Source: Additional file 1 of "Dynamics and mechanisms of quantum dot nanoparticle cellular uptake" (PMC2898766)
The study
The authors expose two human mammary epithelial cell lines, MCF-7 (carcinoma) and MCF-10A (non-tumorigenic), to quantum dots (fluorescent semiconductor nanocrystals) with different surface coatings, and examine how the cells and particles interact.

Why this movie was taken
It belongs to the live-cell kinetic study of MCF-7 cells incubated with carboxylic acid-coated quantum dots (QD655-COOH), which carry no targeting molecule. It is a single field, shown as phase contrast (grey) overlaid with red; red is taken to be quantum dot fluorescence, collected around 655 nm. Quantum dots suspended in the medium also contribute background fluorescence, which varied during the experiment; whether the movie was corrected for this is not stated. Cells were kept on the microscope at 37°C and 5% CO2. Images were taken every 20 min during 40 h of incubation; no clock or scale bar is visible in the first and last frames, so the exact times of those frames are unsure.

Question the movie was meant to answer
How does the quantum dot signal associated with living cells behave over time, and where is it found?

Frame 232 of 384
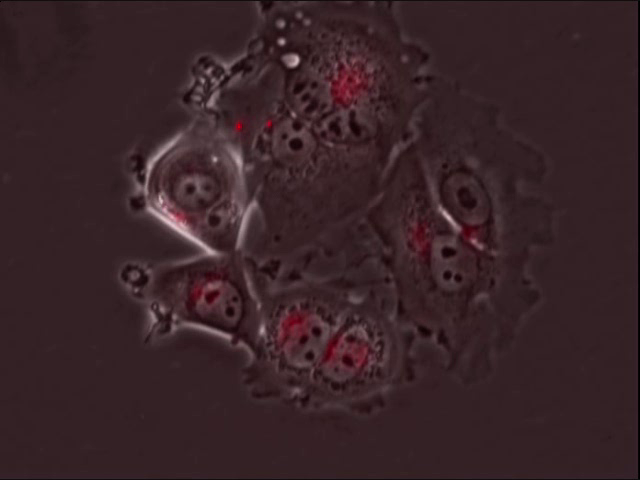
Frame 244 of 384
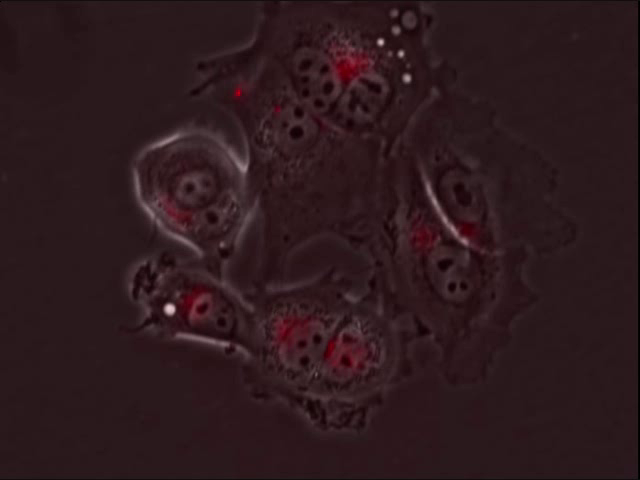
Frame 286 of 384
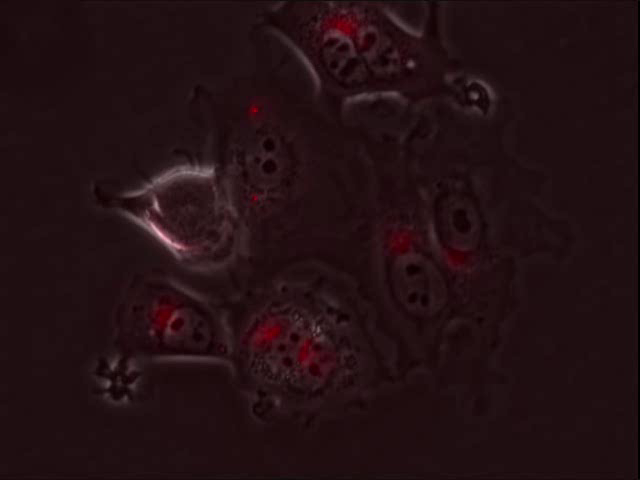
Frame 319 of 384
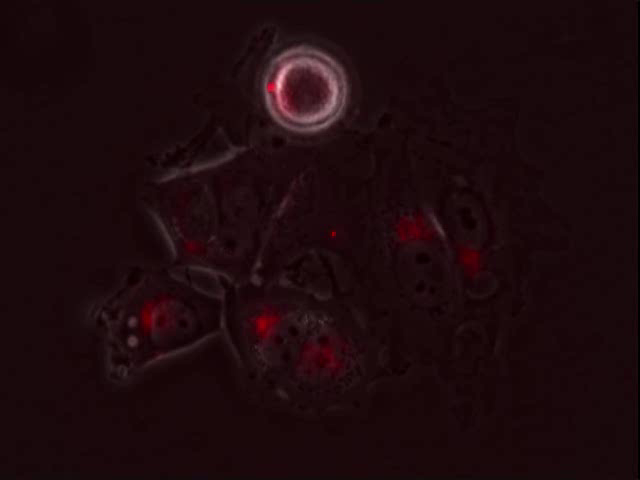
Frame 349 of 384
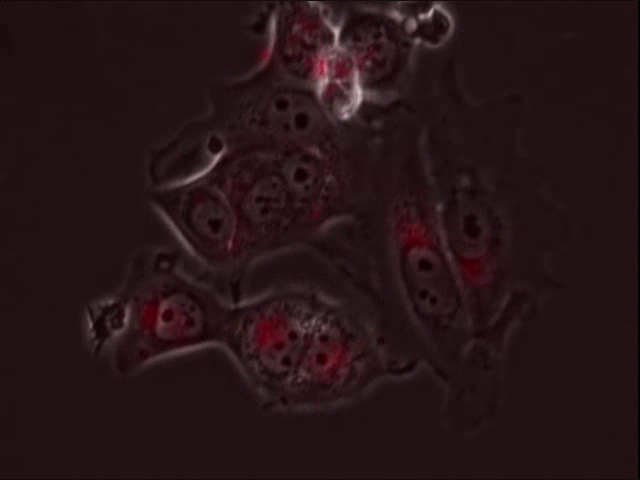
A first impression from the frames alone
An enclosed cell appears to enter mitosis and divide inside an interphase host. Seen: through frame 273 both nuclei are clear, and the upper one lies inside its own round outline. By frame 284 only the upper cell has a complete phase-bright rim and has lost its nuclear outline and nucleoli, while the lower nucleus keeps its nucleolus. At frame 305 a bright partition divides the enclosed space, and by frame 316 there are two new nuclei plus the lower one. Established: two nuclei sharing one cytoplasm usually enter mitosis together, and inner cells can divide in entosis of MCF-7 cells. Inference: this is a cell-in-cell structure whose guest divides while the host does not. No chromosome plate or furrow is resolved, and a cell lying on top of another is not excluded. The nested outline is already present at frame 1, so enclosure probably preceded imaging and was not started by the particles during the movie.

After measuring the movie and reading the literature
A cell divides, apparently inside another cancer cell
In one movie of breast cancer cells taking up fluorescent particles, one cell that seems to sit inside a neighbour loses its nucleus and splits in two within the neighbour's outline while the neighbour's own nucleus stays whole, an event already reported for this cell line.

The test that would settle this, a membrane-labelled z-stack, was never made. What follows concerns one pair in one movie.

Some epithelial cancer cells live for hours inside a neighbour. Is the round body on the island's left flank such a guest, and does it divide while its host does not?

The division is real. Each image is repeated about three times, so one step is 20 min. In frames 280-282 two nuclei with nucleoli are sharp. In 283-285 the upper one is gone and the lower one keeps its nucleolus. A bright partition crosses the upper cell by frames 298-300, and two new nuclei then appear beside the old one. That is mitosis and cytokinesis over about 80-120 min, although no chromosome plate is resolved.

Whether the cell is inside is less sure. In favour, the partition and both daughters stay within the outer outline, and the left daughter has its own oval. Quantum dots form a crescent along the guest's lower-left edge. The guest in mitosis shows no dots in 3 of 3 images, whereas 3 of 3 other mitotic cells are loaded with them. Against this, the crescent covers only about three of eight sectors. The guest's halo is weak and half-broken, but so, less strongly, is that of a mitotic cell merely touching its neighbour. A closed outline could not be shown, and at frames 1-100 the two look like close neighbours as much as a nested pair. Two of seven other interphase cells also had almost no dots over the nucleus. I put enclosure at about 0.65 and a stacked or indented neighbour at about 0.3.

Afterwards the daughters' outlines fade with no visible death. Release, merging and flattening cannot be separated. Nothing here tests how the pair formed or whether the particles played a part.

The paper never mentions the event. Its Fig 3A shows the pair before (30 h) and after (35 h), unlabelled. The other data figures show nothing like it.

Division of an inner cell is known in this very line: a review cites about 9% of internalised MCF-7 cells, and untreated adherent MCF-7 cells form such pairs. So this is an unremarked probable example, not a discovery. The one possibly new point is that the guest stays free of nanoparticles while its host is loaded. One cell cannot establish that; adding dots to membrane-labelled pairs already formed would.

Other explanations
1. The dividing cell lies on, under or deep in a dent of its neighbour, not enclosed: about 0.3. For: no z information; in frames 1-10 the two look like close neighbours separated by one curved line, and at 40-100 no nested outline is seen; one-sided crescent; broken halo also in a touching pair. Against: the partition and both daughters stay within the outer outline, with the lower nucleus and red between them; an exposed cell would be expected to take up dots, as 3 of 3 other mitotic cells did, although 2 of 7 interphase cells had almost none over the nucleus.
2. One binucleate cell with one nucleus dividing: about 0.05. For: three nuclei end in one spread area. Against: asynchronous mitosis, and a partition confined to the upper cell.
3. Artefact of compression, focus or repeats: <0.01. Repeats are understood; the sequence runs over more than 10 distinct images; Fig 3A shows before and after.
4. Caused by the particles: cannot be judged; there is no untreated movie.

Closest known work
Nearest opened: PMC9102690, a review giving Overholtzer et al. 2007: about 9% of internalised MCF-7 cells divide inside the host (0.8% in MCF-10A). Same cell line and event; those counts were on detached cells without particles. The 2007 paper was not opened. PMC10907354 (passages opened) repeats the figures.
PMC5505699 (passages opened): adherent, untreated MCF-7 cells form cell-in-cell pairs around division, and a fixed breast carcinoma shows a mitotic inner cell. There mitosis goes with entry; entry is not seen here.
PMC5624876 (passages opened): 13 adherent MCF-7 pairs by time-lapse, 9 inner cells degraded, 4 exited; no inner division in the passages read.
PMC9368617 (passages opened): warns that time-lapse cannot tell under, above or inside.
Left as new: only the lack of detectable quantum dots in the inner cell (1 cell); two searches found no test of this.

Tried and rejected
Halo as proof of enclosure: demoted, because a touching, non-enclosed mitotic cell also has a broken halo. First red comparison used unequal circles; rerun with equal discs, which kept the mitotic contrast but weakened the interphase one. Polar unwraps to show a closed outline: did not show it. "Nested outline for over 20 h" and "enclosed about 31 h before division" in my first draft: withdrawn. Box total of red as an uptake curve: rejected because medium background and neighbours dominate. Fusion versus release of the daughters: cannot be told.

